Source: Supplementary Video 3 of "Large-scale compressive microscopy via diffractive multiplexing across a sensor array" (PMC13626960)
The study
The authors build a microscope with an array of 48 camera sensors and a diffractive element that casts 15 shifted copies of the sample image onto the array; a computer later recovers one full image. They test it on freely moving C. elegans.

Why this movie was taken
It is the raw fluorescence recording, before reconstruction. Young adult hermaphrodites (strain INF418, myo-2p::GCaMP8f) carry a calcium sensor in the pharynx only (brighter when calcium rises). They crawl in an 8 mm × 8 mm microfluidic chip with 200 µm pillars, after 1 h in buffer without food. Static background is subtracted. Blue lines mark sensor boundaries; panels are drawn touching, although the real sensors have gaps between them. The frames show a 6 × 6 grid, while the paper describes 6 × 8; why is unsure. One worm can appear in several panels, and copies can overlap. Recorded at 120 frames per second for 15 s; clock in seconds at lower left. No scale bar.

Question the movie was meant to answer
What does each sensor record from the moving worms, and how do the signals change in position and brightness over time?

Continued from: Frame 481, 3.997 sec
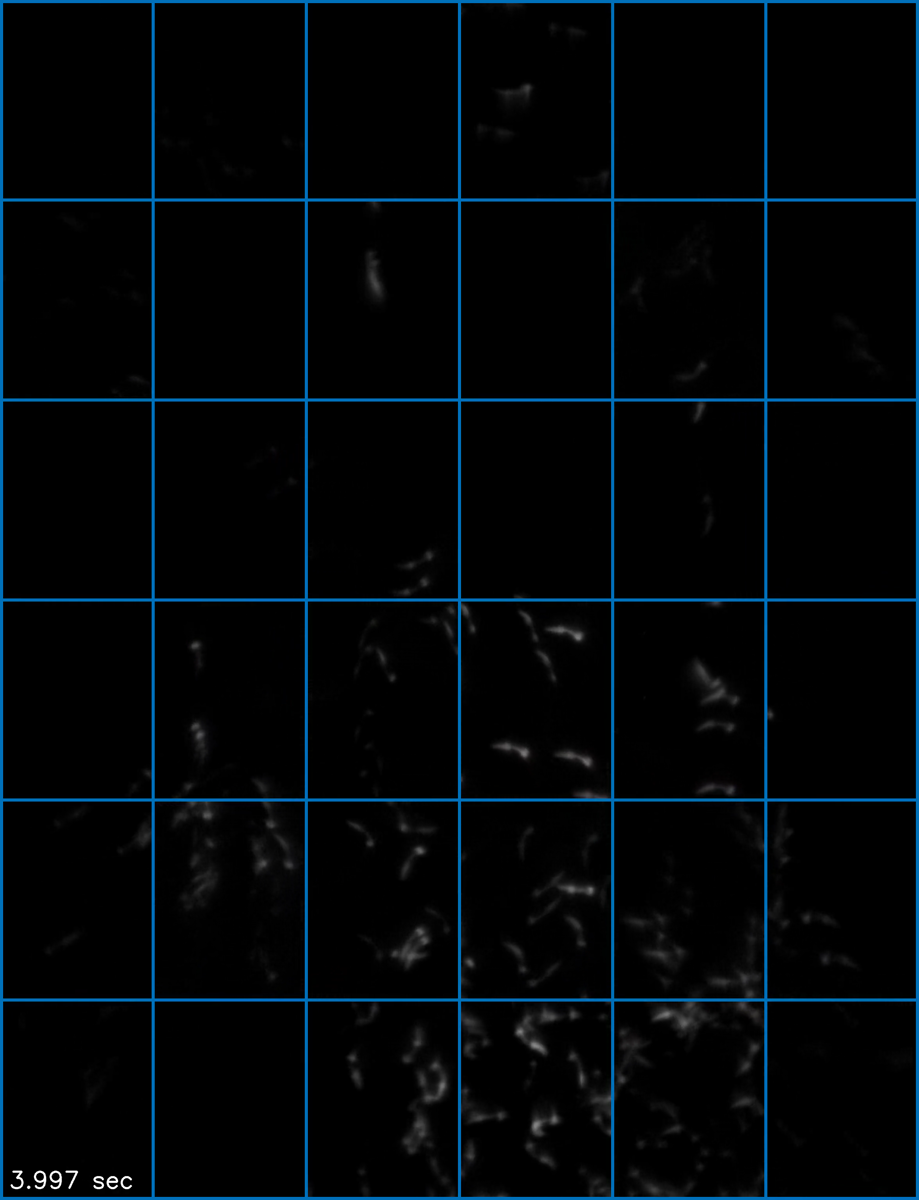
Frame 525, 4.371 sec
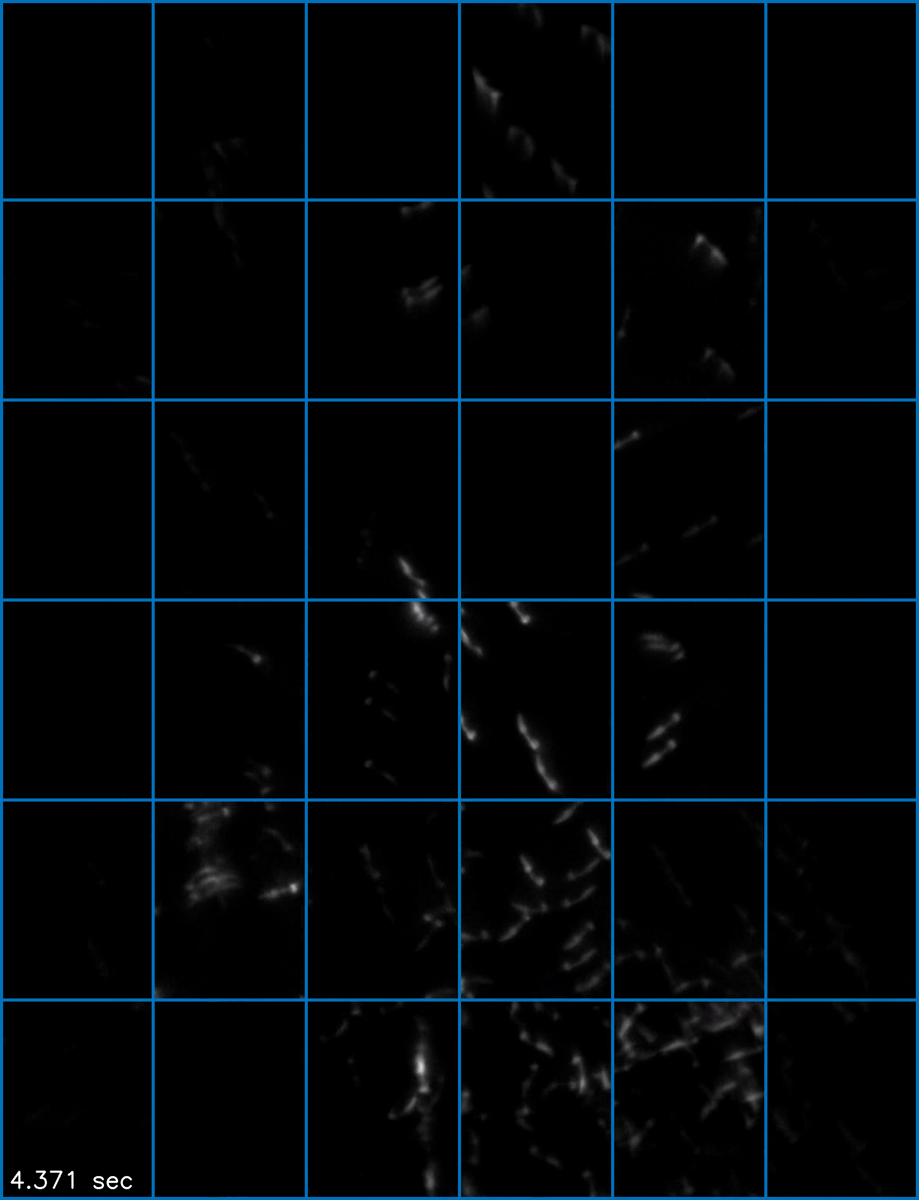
The central worm ends its long bend and its opposite body-wall muscles probably take over. The trio of pharynx images stays nearly crosswise until about 4.17 s, then curves by 4.25 s as the corpora tilt ahead of the presumed terminal bulbs, and turns back toward lengthwise by 4.37 s. The pharynx bends with the head, probably nose first.

Pumping also pauses here. The signal falls steadily after 3.9 s to its lowest at about 4.17 s, then doubles by 4.28 s. That gap of about 0.4 s is longer than the earlier quarter-second spacing, so the rhythm is irregular. The dim images keep their sharp outlines, which favours calcium over focus.

Another pharynx, high on the array, swings from lengthwise to crosswise in about 0.17 s. Its separate copies brighten together by 4.12 to 4.17 s and fade by 4.30 s, the length of one pump. An intense lengthwise streak that forms in the bottom row by 4.25 s is probably stacked copies adding together.

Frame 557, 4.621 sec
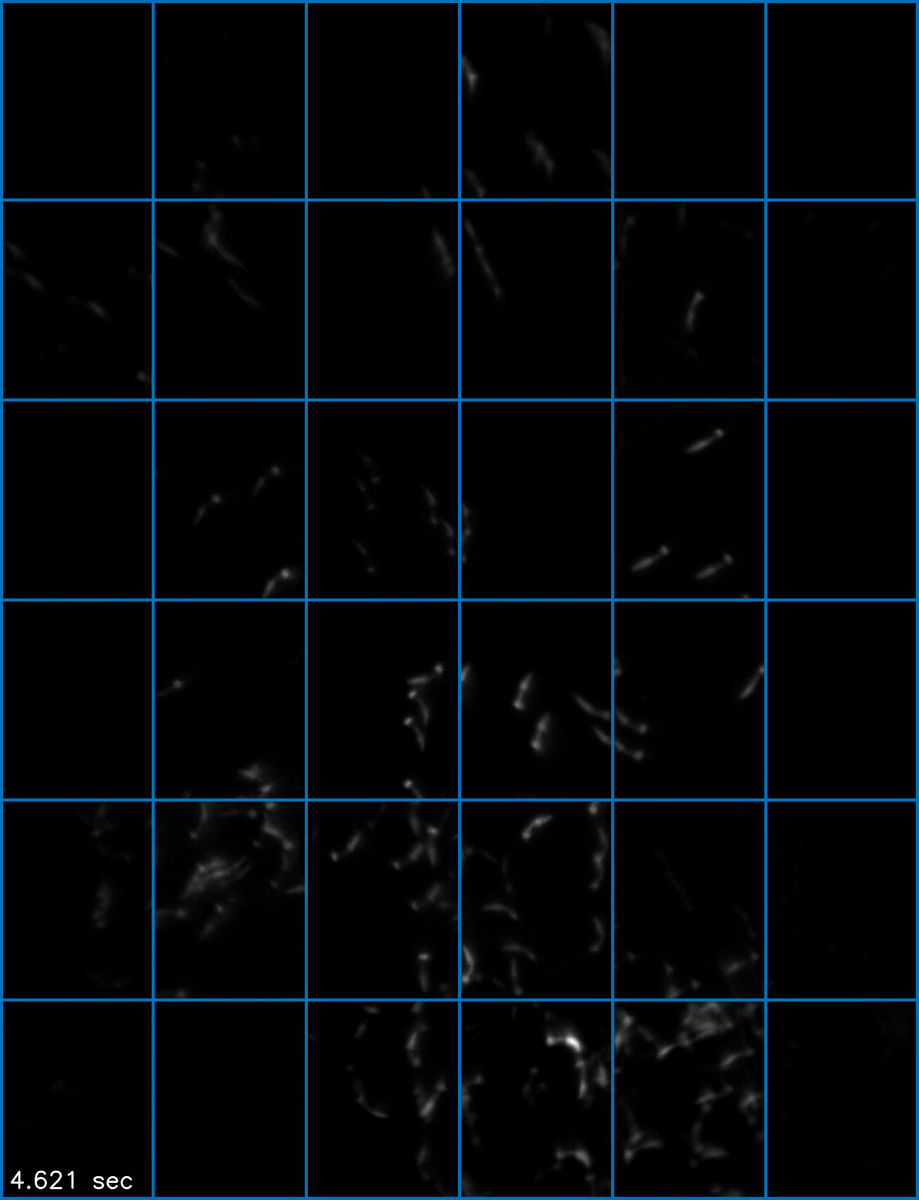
The worms' body-wall muscles keep bending heads at different times. The central worm carries its pharynx images back through lengthwise into the opposite tilt, about 40 degrees in 0.25 s. A neighbouring worm bends faster: its paired images swing through crosswise to the opposite tilt by about 4.6 s.

Several pharynges fire within this interval. The central one fades by about 4.45 s and brightens again by 4.58 s, a quarter of a second after its previous pulse. In another pharynx three copies brighten together between 4.37 and 4.50 s with only slight drift and almost no turning, which is what calcium entry at the start of a pump should look like. At least half of the worms peak between 4.38 and 4.58 s, but not together, as expected if each pharynx runs its own rhythm.

Another worm appears to glide along its own axis, rod ahead of its probable terminal bulb, so probably forward. The intense bottom-row streak splits into dimmer images by about 4.5 s, supporting stacked copies.

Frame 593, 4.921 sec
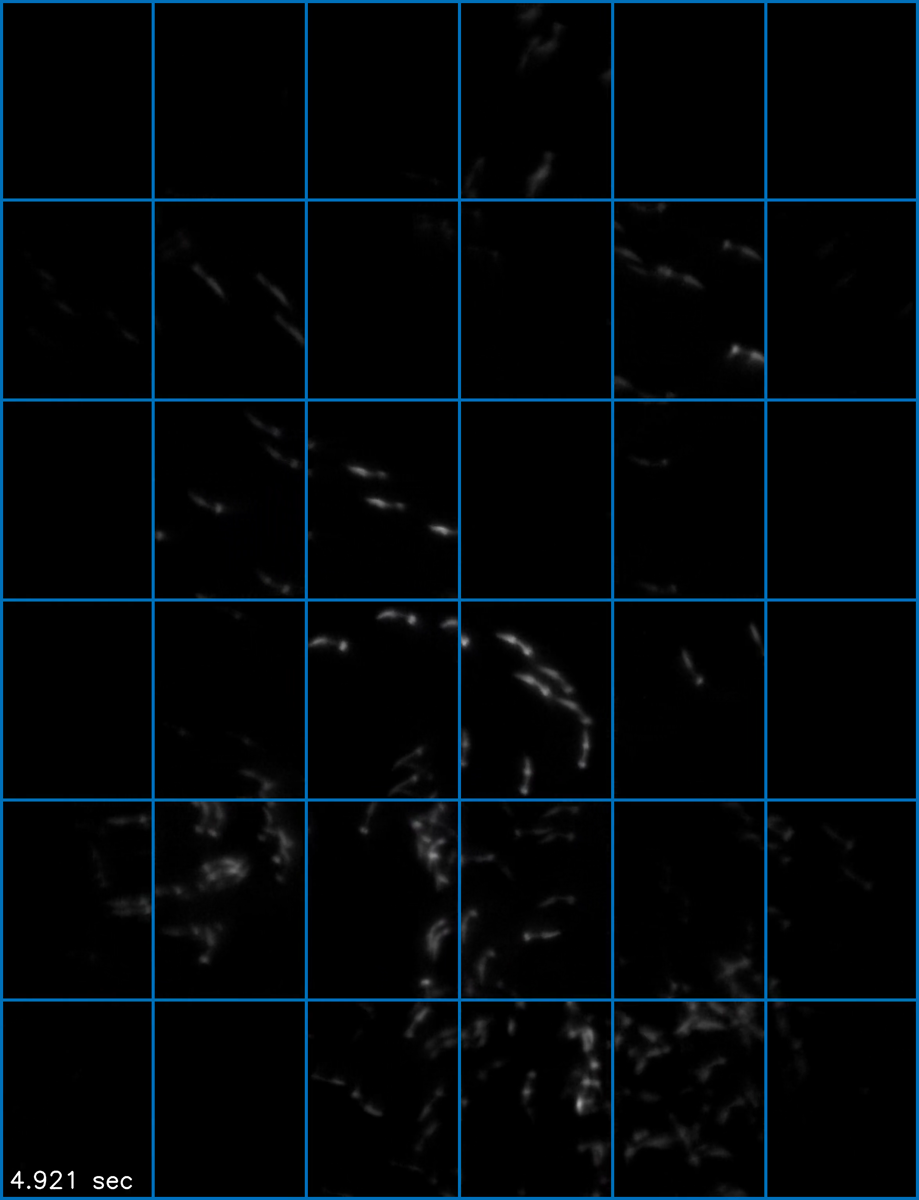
The worms' body-wall muscles drive another round of fast head bends. In one worm the probable terminal bulb moves little while the rod sweeps about 70 degrees by 4.82 s, then swings back by 4.92 s, an abrupt reversal expected when the opposite muscles take over. The central pharynx also reverses near 4.7 s and sweeps back. The arc that forms is several pharynges in line, not one long organ.

Pumping continues in most of them. The central pharynx is at its dimmest near 4.72 s and nearly triples by 4.88 s; other copies drift into it, but its own calcium rises too. A trio elsewhere is bright at about 4.65 s and fades in all three copies by about 4.82 s, mostly before it turns, as muscle relaxation would produce. Another trio brightens sharply while turning crosswise and is still bright at 4.9 s. A neighbouring pharynx dims and recovers within the interval, another pump-length cycle.

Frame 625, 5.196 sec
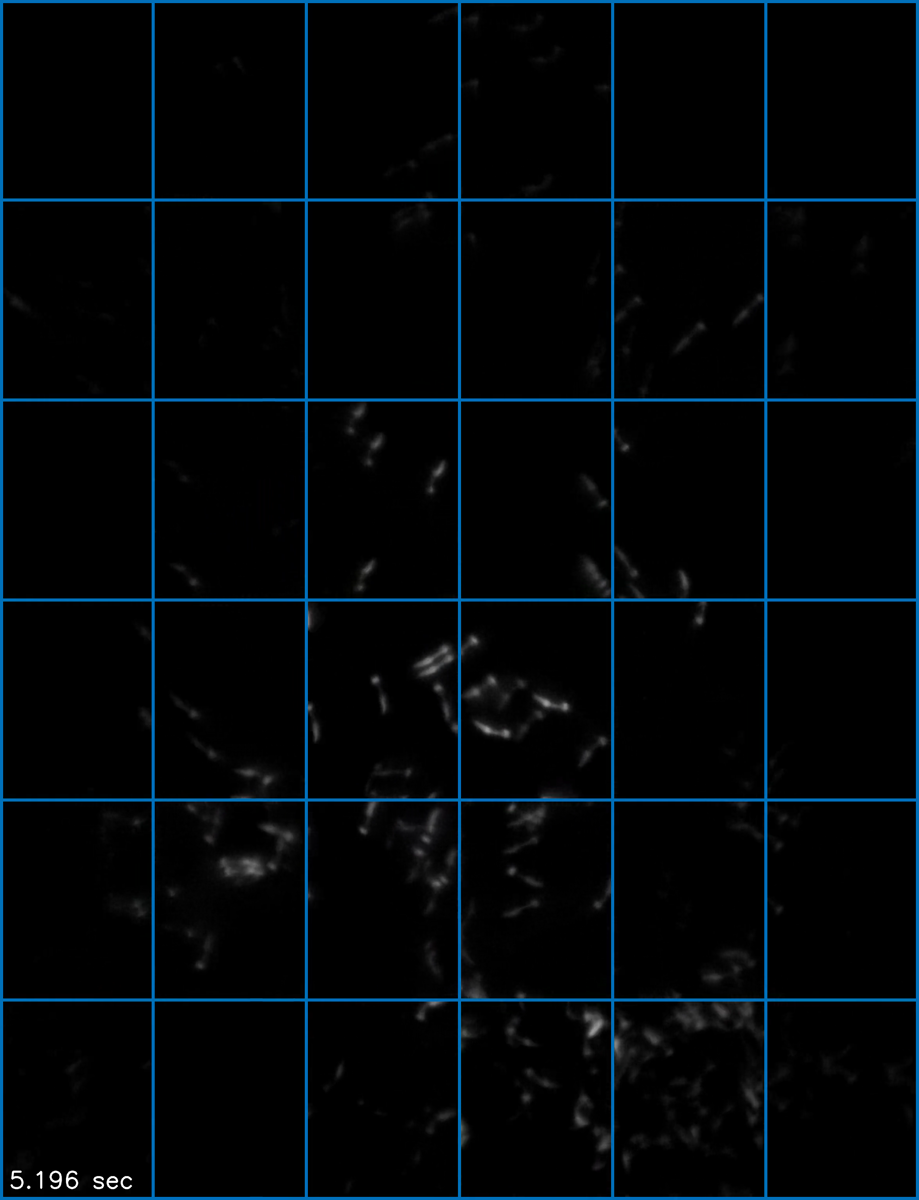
The worms' body-wall muscles now drive one of the fastest rounds of head bends so far. In the trio that had paused crosswise, the pharynx turns roughly 100 degrees, through lengthwise to the opposite tilt, in about 0.28 s. Another worm's pharynx swings from lengthwise to nearly crosswise and curves as it goes.

The turning trio shows two complete pumps. Two of its copies are bright at 4.92 s, fall to just over half by 5.00 s, return to the same peak by 5.10 s and fade again by 5.2 s. The copies follow each other closely and stay equally sharp at peak and trough, so calcium in the muscle, not focus or one optical path, sets the brightness. Pulses 0.2 s apart mean about 5 pumps per second.

A solitary pharynx lower down brightens within 0.05 s, holds until about 5.07 s and fades by 5.15 s, a single pump-length pulse. Elsewhere three copies of one pharynx steepen and fade together by 5.07 s, which fits relaxation.

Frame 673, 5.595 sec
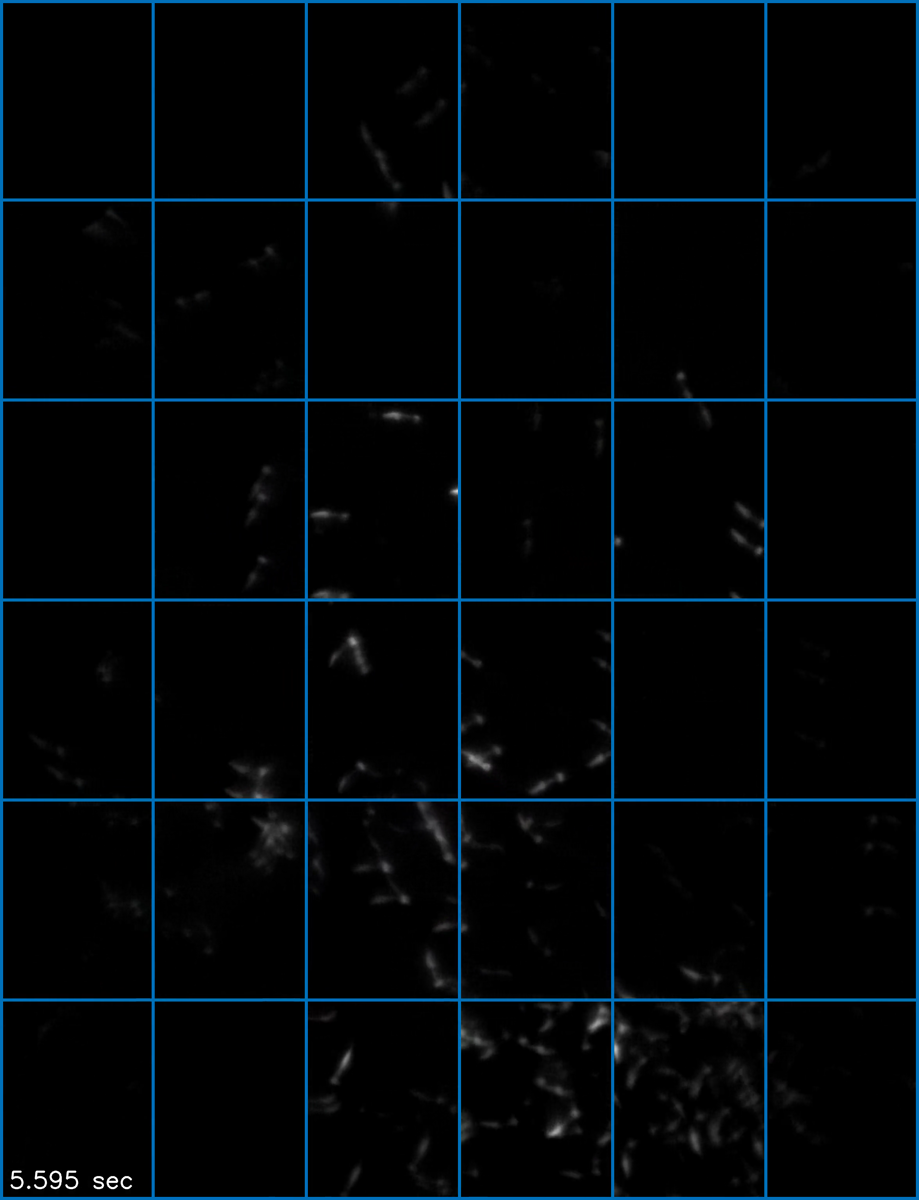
Body-wall muscles drive several head bends through crosswise at once, each on its own timing. A closely spaced pair of pharynx images turns roughly 90 degrees in 0.4 s, slowly at first and fastest after about 5.4 s. It is brightest near 5.28 s and then dims by more than half; the end of a pump fits that fall, while the blur mid-turn suggests some loss of focus as well. Another pharynx swings from lengthwise to crosswise by 5.40 to 5.47 s, probable terminal bulb still bright, then curves as its rod begins to tilt, as expected when the bending head flexes the organ. One copy shrinks to a bulb at its sensor's edge and vanishes: departure, not relaxation.

Higher up, a pharynx turns through lengthwise to the opposite tilt, dimming near 5.32 s and brightening by 5.47 s as its next pump begins. Elsewhere, separate copies of one pharynx, dim at 5.35 s, brighten together after 5.4 s as they turn crosswise, again fitting calcium entry. The broad streak brightening lower down is probably stacked copies.

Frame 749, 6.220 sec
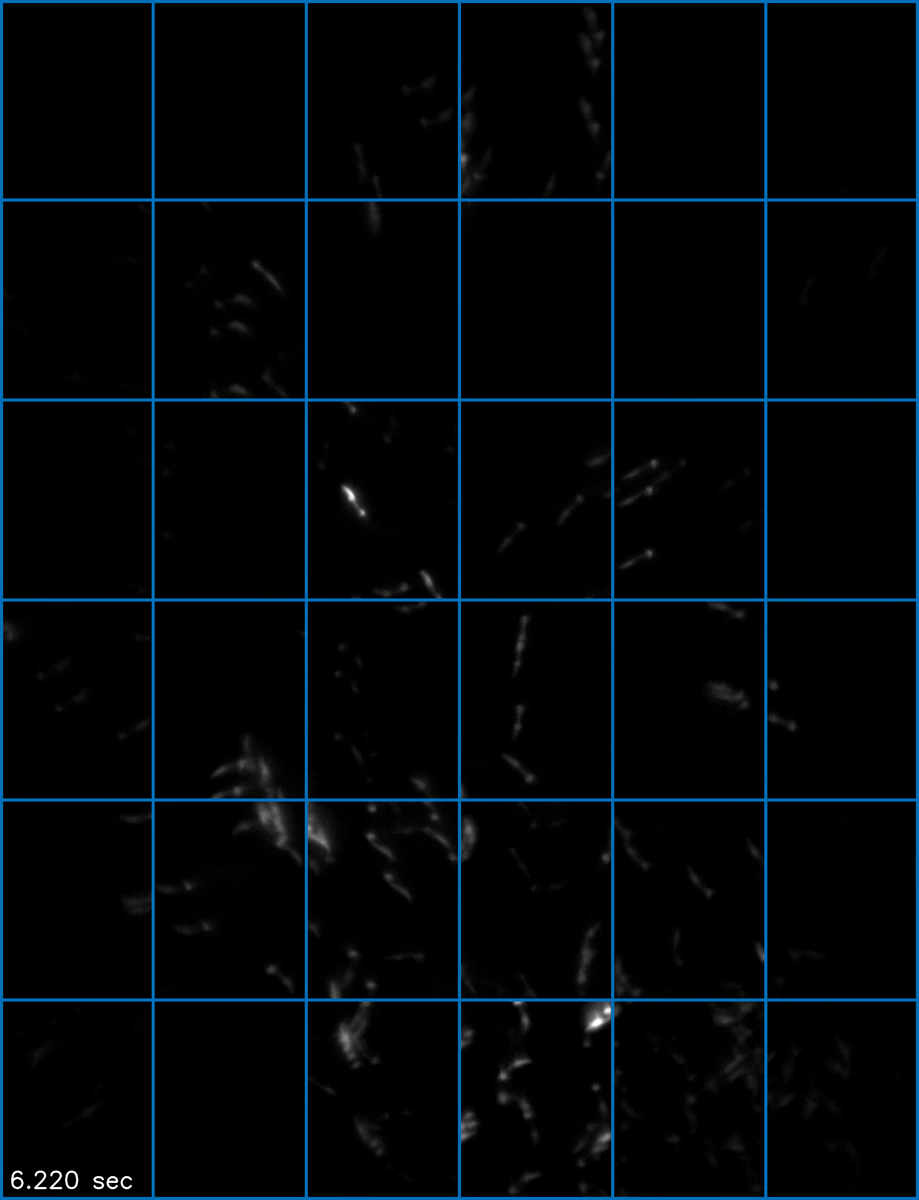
The body-wall muscles of one worm now drive a long head bend: its trio of pharynx images enters from a sensor edge, tilted, passes crosswise by about 5.92 s and is nearly lengthwise by 6.22 s. That is roughly 110 degrees in 0.5 s. The pharynx travels rod ahead of its probable terminal bulb, and the rod curves into the new angle before the bulb follows, as expected if the nose leads the bend.

This pharynx pumps twice on the way, then rests. It is bright at about 5.78 s, loses a third of its signal by 5.86 s, peaks again at 5.97 s and then fades to about 40% by 6.22 s, all while in view.

The most intense pharynx nearby peaks at about 5.8 s, dims while crosswise and flares near 6.2 s at the opposite tilt. Its separate copies change together, so these are probably two pumps about 0.4 s apart. A diffuse tangle lower down sharpens into brighter parallel streaks, probably copies coming into alignment. The bright bottom-row spot persists among crossing images, consistent with summed light.

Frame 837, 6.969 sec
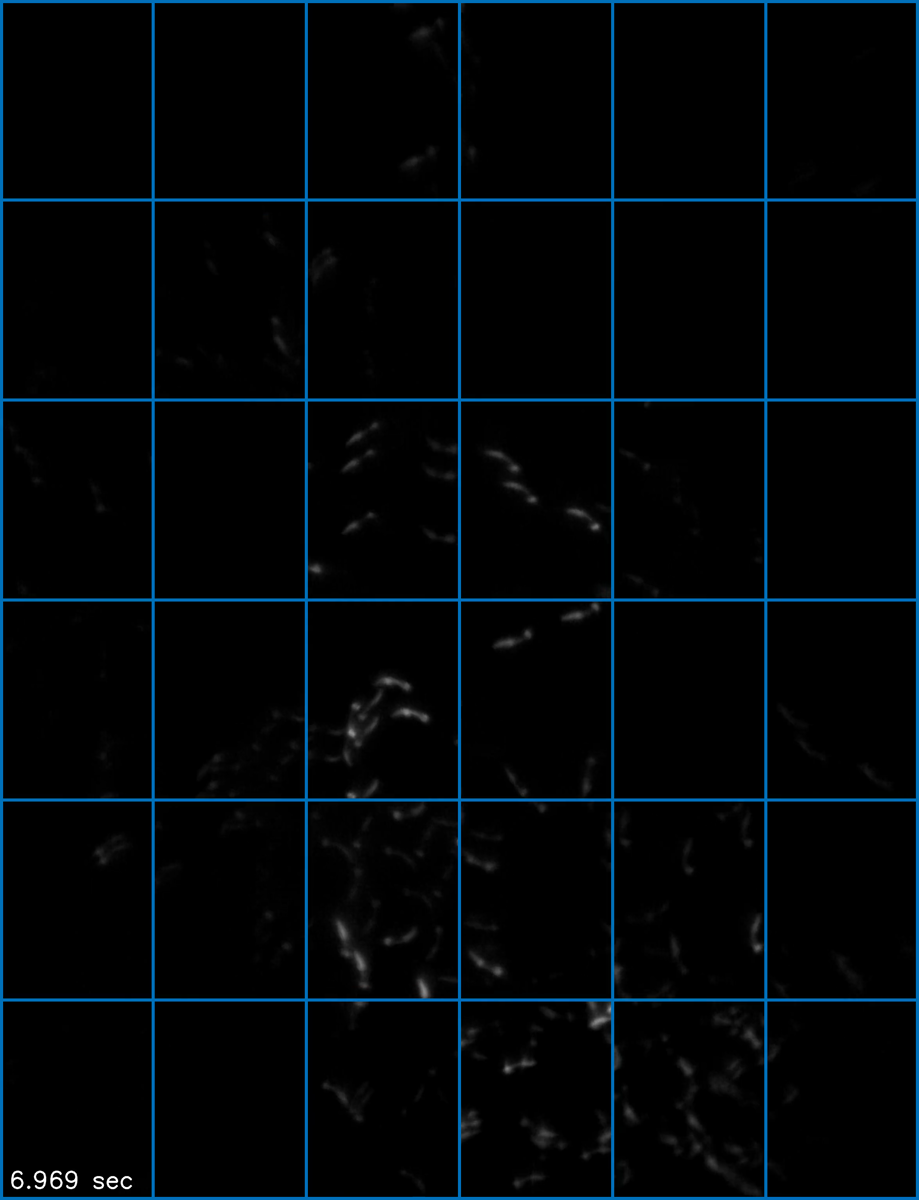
The worms' body-wall muscles continue their out-of-step bends. A central line of pharynx images, copies of one organ, is nearly lengthwise at 6.47 s; the pharynx is crosswise by about 6.75 s, tilts the opposite way by 6.84 to 6.9 s and then swings back. This fast sweep, with the organ flexing, fits a vigorous head bend and reversal. One bottom-row pharynx barely moves from about 6.6 s, so bending remains uneven among worms.

That central pharynx restarts pumping after its rest: it more than doubles in brightness within 0.1 s to peak near 6.38 s, peaks again near 6.6 s, is dim at 6.8 s and bright at 6.95 s. Pulses come singly or a few at a time, not as a steady train. The intense pharynx from my last note turns crosswise and dims within about 0.13 s, the usual fall after a pump, and then stays faint. The neighbouring tangle breaks up by 6.72 s as copies separate. Lower down, other pharynges brighten by 6.97 s as they turn through lengthwise; calcium entry or better alignment of copies would fit.

